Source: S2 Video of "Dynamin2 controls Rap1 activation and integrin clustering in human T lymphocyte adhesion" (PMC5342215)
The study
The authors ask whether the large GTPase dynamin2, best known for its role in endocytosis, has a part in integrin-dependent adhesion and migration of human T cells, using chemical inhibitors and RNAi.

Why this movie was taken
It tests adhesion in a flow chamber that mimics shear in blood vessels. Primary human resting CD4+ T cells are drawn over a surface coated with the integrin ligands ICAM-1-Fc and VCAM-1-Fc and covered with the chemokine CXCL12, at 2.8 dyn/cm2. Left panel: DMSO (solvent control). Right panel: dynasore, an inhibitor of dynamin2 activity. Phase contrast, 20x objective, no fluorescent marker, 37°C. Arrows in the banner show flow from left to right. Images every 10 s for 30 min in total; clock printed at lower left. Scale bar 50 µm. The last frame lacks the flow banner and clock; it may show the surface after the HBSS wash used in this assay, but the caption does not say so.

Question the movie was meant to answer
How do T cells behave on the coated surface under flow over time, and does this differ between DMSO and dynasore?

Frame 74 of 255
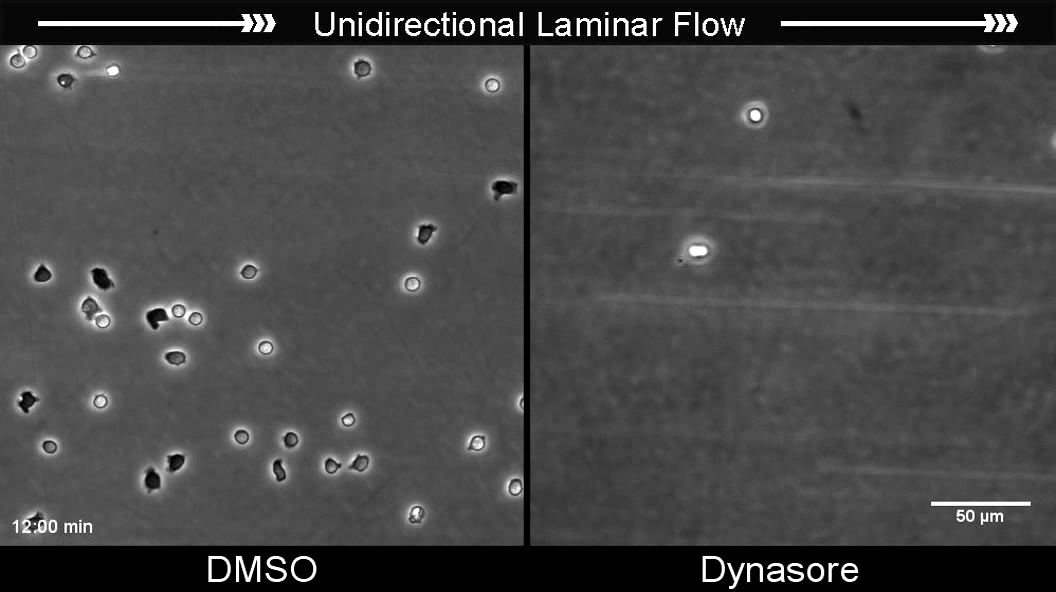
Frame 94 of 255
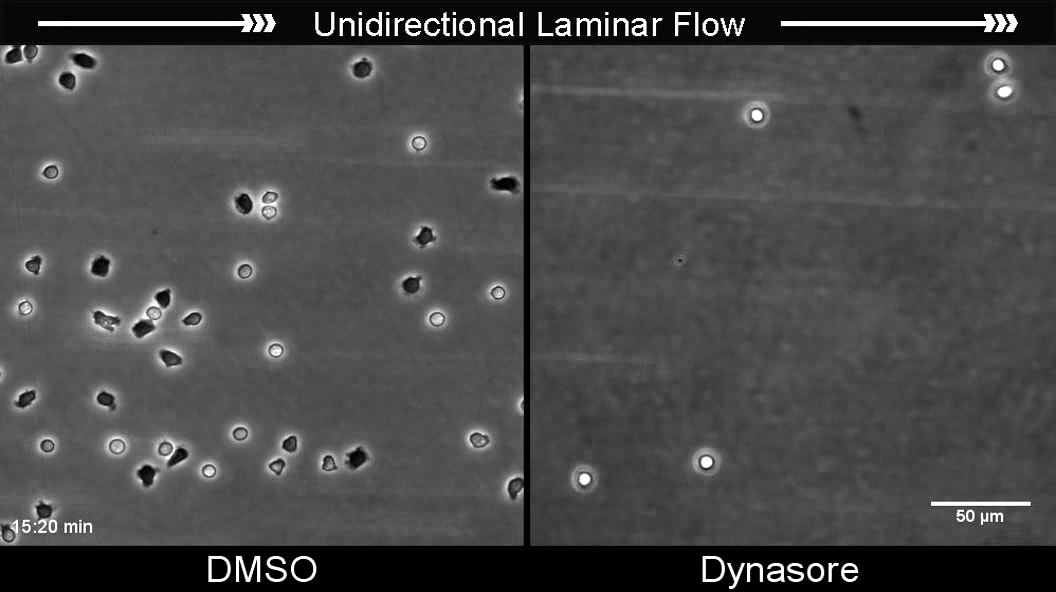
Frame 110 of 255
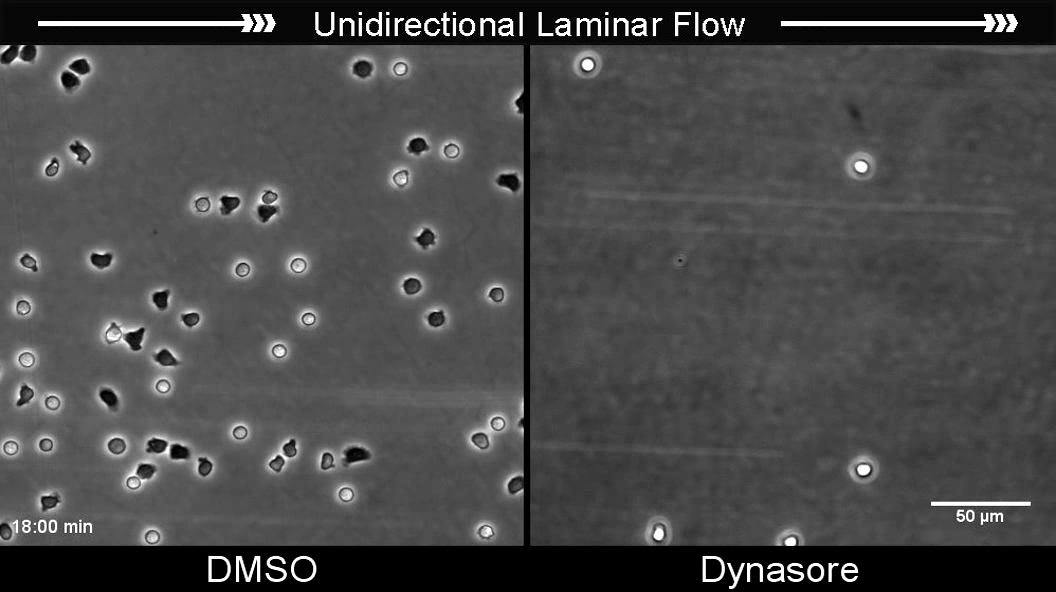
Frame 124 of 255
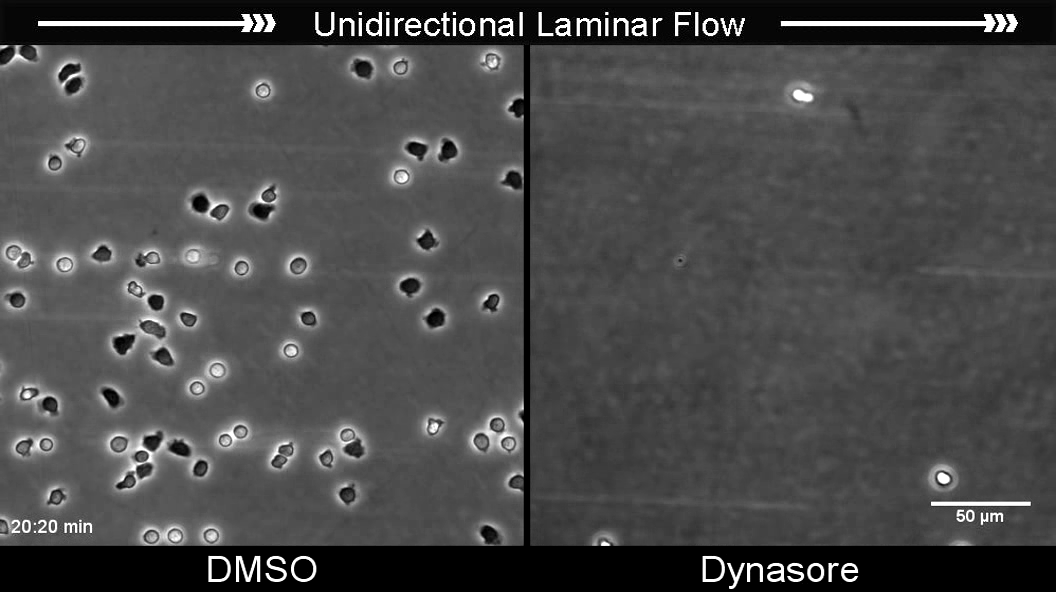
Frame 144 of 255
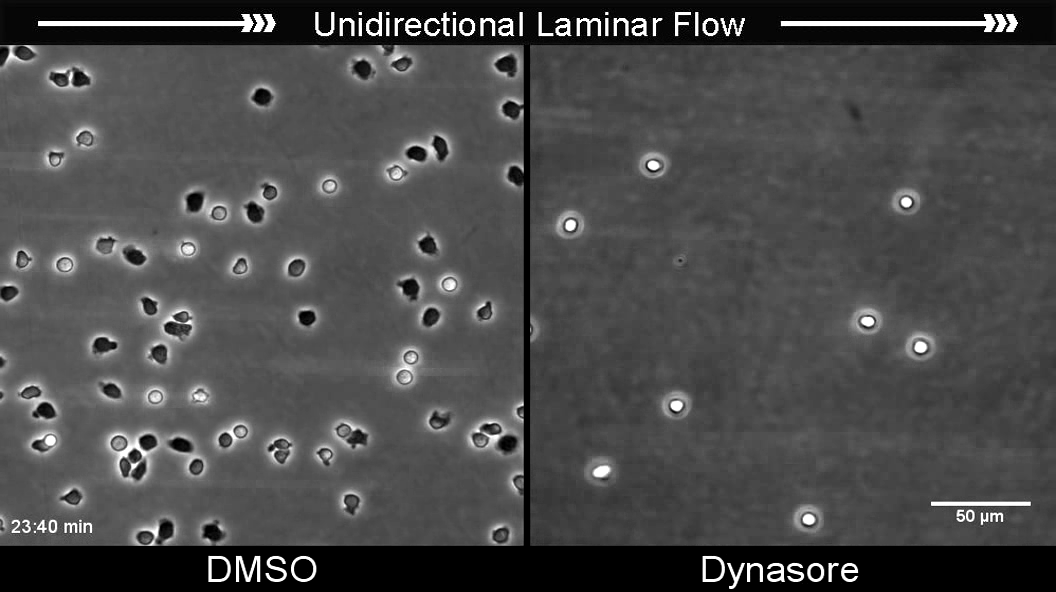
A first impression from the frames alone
Two neighbouring control T cells crawl persistently in opposite directions under the same shear, and they look different. Seen: the dark cell shifts upstream from about 12:00 and keeps going to 30:00, becoming rod-shaped with a knob trailing downstream. The paler elongated cell starts upstream of it, passes it around 17:40-18:50 and, if tracked correctly, moves tens of µm downstream by 30:00. Each had its direction before they met, so contact did not set it. Other cells nearby stay fixed, so stage drift is not the cause. Established: T cell direction under flow can depend on LFA-1 versus VLA-4 use. Inference: the two optical forms, dark and compact versus pale and elongated, may mark two adhesion modes that coexist on one mixed surface. The notes follow the upstream cell but mention only a short downstream move by the other. The identity of the pale cell through the meeting is the weak point.

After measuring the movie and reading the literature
Two neighbouring T cells crawl opposite ways
In one pair of cells in one movie, a dark, flat T cell crawled about 42 µm against the flow while a paler neighbour moved about 70 µm with it; T cells are already known to take either direction on such mixed surfaces, and why these two differed was not tested.

What decides the interpretation is missing: integrin use was neither measured nor blocked, flow was not reversed, and the one available test, direction against appearance across cells, was not significant. The observation itself holds, for one pair of cells in one movie.

In the control panel a phase-dark, flat T cell crawled 42 µm against the flow in 18 min, while a paler, mottled neighbour moved 70 µm with it in 19.5 min. The identity of the pale cell at the meeting, the first reader's weak point, is resolved: in consecutive 10 s frames it rounds up, slips past the dark cell and re-spreads on the downstream side, while the black cell stays distinct. Both directions were set earlier, and drift is about 1 µm at most. The pair is extreme: only 1 of 55 automatic tracks went more than 20 µm upstream and 1 of 55 downstream, with the hand-tracked pale cell as a second.

Three details change the picture. The pale cell landed from the flow already polarised with a knob. About 13 µm of its travel is a fast step at the contact, probably helped by shear. Appearances are not permanent: the pale cell was dark for about a minute without reversing, and the dark cell was pale when it settled.

Does appearance mark an adhesion mode? In the paper's static movies with CXCL12, solid dark bodies make up 0.40 of objects on ICAM-1 and 0.01 on VCAM-1. This is one movie per ligand, under separate imaging conditions, a first measurement failed to detect it, and some pale crawlers occur on ICAM-1. In the flow movie direction is not tied to intensity (rho 0.18, p 0.19) or shape (p 0.34), and the windowed interval spans zero. Darker tracks split 15 up/4 down and paler ones 4 up/5 down, a trend resting on few cells. A dark-grey cell also travelled 34 µm downstream.

The phenomenon is known. CD4+ T cells go upstream on ICAM-1 and mixed surfaces and downstream on VCAM-1 (PMC6527389), and on mixed surfaces T cells split into two opposite populations (Hornung 2020 as described in PMC10651737; PMC8058417). The source paper does not discuss direction in the passages found, but Fig 2A plots two crossing red tracks whose ends match these two cells.

Best reading: a clear single pair consistent with a known two-way choice, with a cell-state difference as main rival. Tracking all cells with LFA-1 or VLA-4 blocked after arrest would decide it.

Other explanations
1. Cell-state or subset difference: the pale cell arrives already polarised, so it may be a pre-activated or memory cell or a non-T contaminant; cells are MACS-enriched from buffy coat and no purity was found in the passages read. Against a contaminant: rounded body about 16 x 20 px against about 15 px for round T cells (by eye). About 25%; could also be why integrin use differs.
2. Weak adhesion with shear-assisted stepping: for, rounding and the 13 µm step at frames 112-116; against, slow progress with a leading front before and after. About 15%.
3. Random persistent crawling in two cells picked because they are extreme: for, tracks radiate in all directions, including 23-31 µm cross-stream runs, and only 1 of 55 exceeds 20 µm upstream; against, straightness 0.79-0.90, which alone does not exclude it. About 12%.
4. Identity swap or drift: excluded as far as 10 s frames allow; <3%.

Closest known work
Nearest opened: PMC8058417 (passages), which explains bistable upstream/downstream orientation of lymphocytes on ICAM-1 and VCAM-1 by front/rear integrin regulation; and PMC10651737 (review, passages), which describes Hornung et al. 2020: on mixed ICAM-1/VCAM-1, T cells form two populations of opposite orientation set by LFA-1/VLA-4 expression. Same phenomenon; here no integrin was measured. It also cites broad lamellipods on ICAM-1 and weaker ones on VCAM-1.
Hornung 2020 itself (PMC7002925): tried, not in the open collection; not read.
PMC6527389 (opened, passages): human CD4+ T cells after arrest go mostly upstream on ICAM-1 or mixed surfaces, downstream on VCAM-1. Differs: shear rate 100/s, selectin in the coating.
PMC5741619 (abstract only): marginal zone B cells go upstream on ICAM-1, downstream on VCAM-1.
Left as new: only the untested idea that phase-contrast appearance reports the adhesion mode.

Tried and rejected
Identity swap at the meeting: rejected. Stage drift: rejected. Direction predicted by phase intensity or aspect ratio: tested, not significant. Automatic tracking recovered the dark cell but not the pale one, hence hand keypoints. First S3/S4 segmentation was dominated by halos (darkness cut reached by 0.00 of cells in all panels) and so could not detect the dark cells visible by eye; the later solid-dark-body count, with unstimulated panels at 0.08 and 0.02, replaced it. That measure was chosen after the first failed, and illumination differs between movies. The 55 population tracks were not all checked by eye; some may contain swaps or fragments.

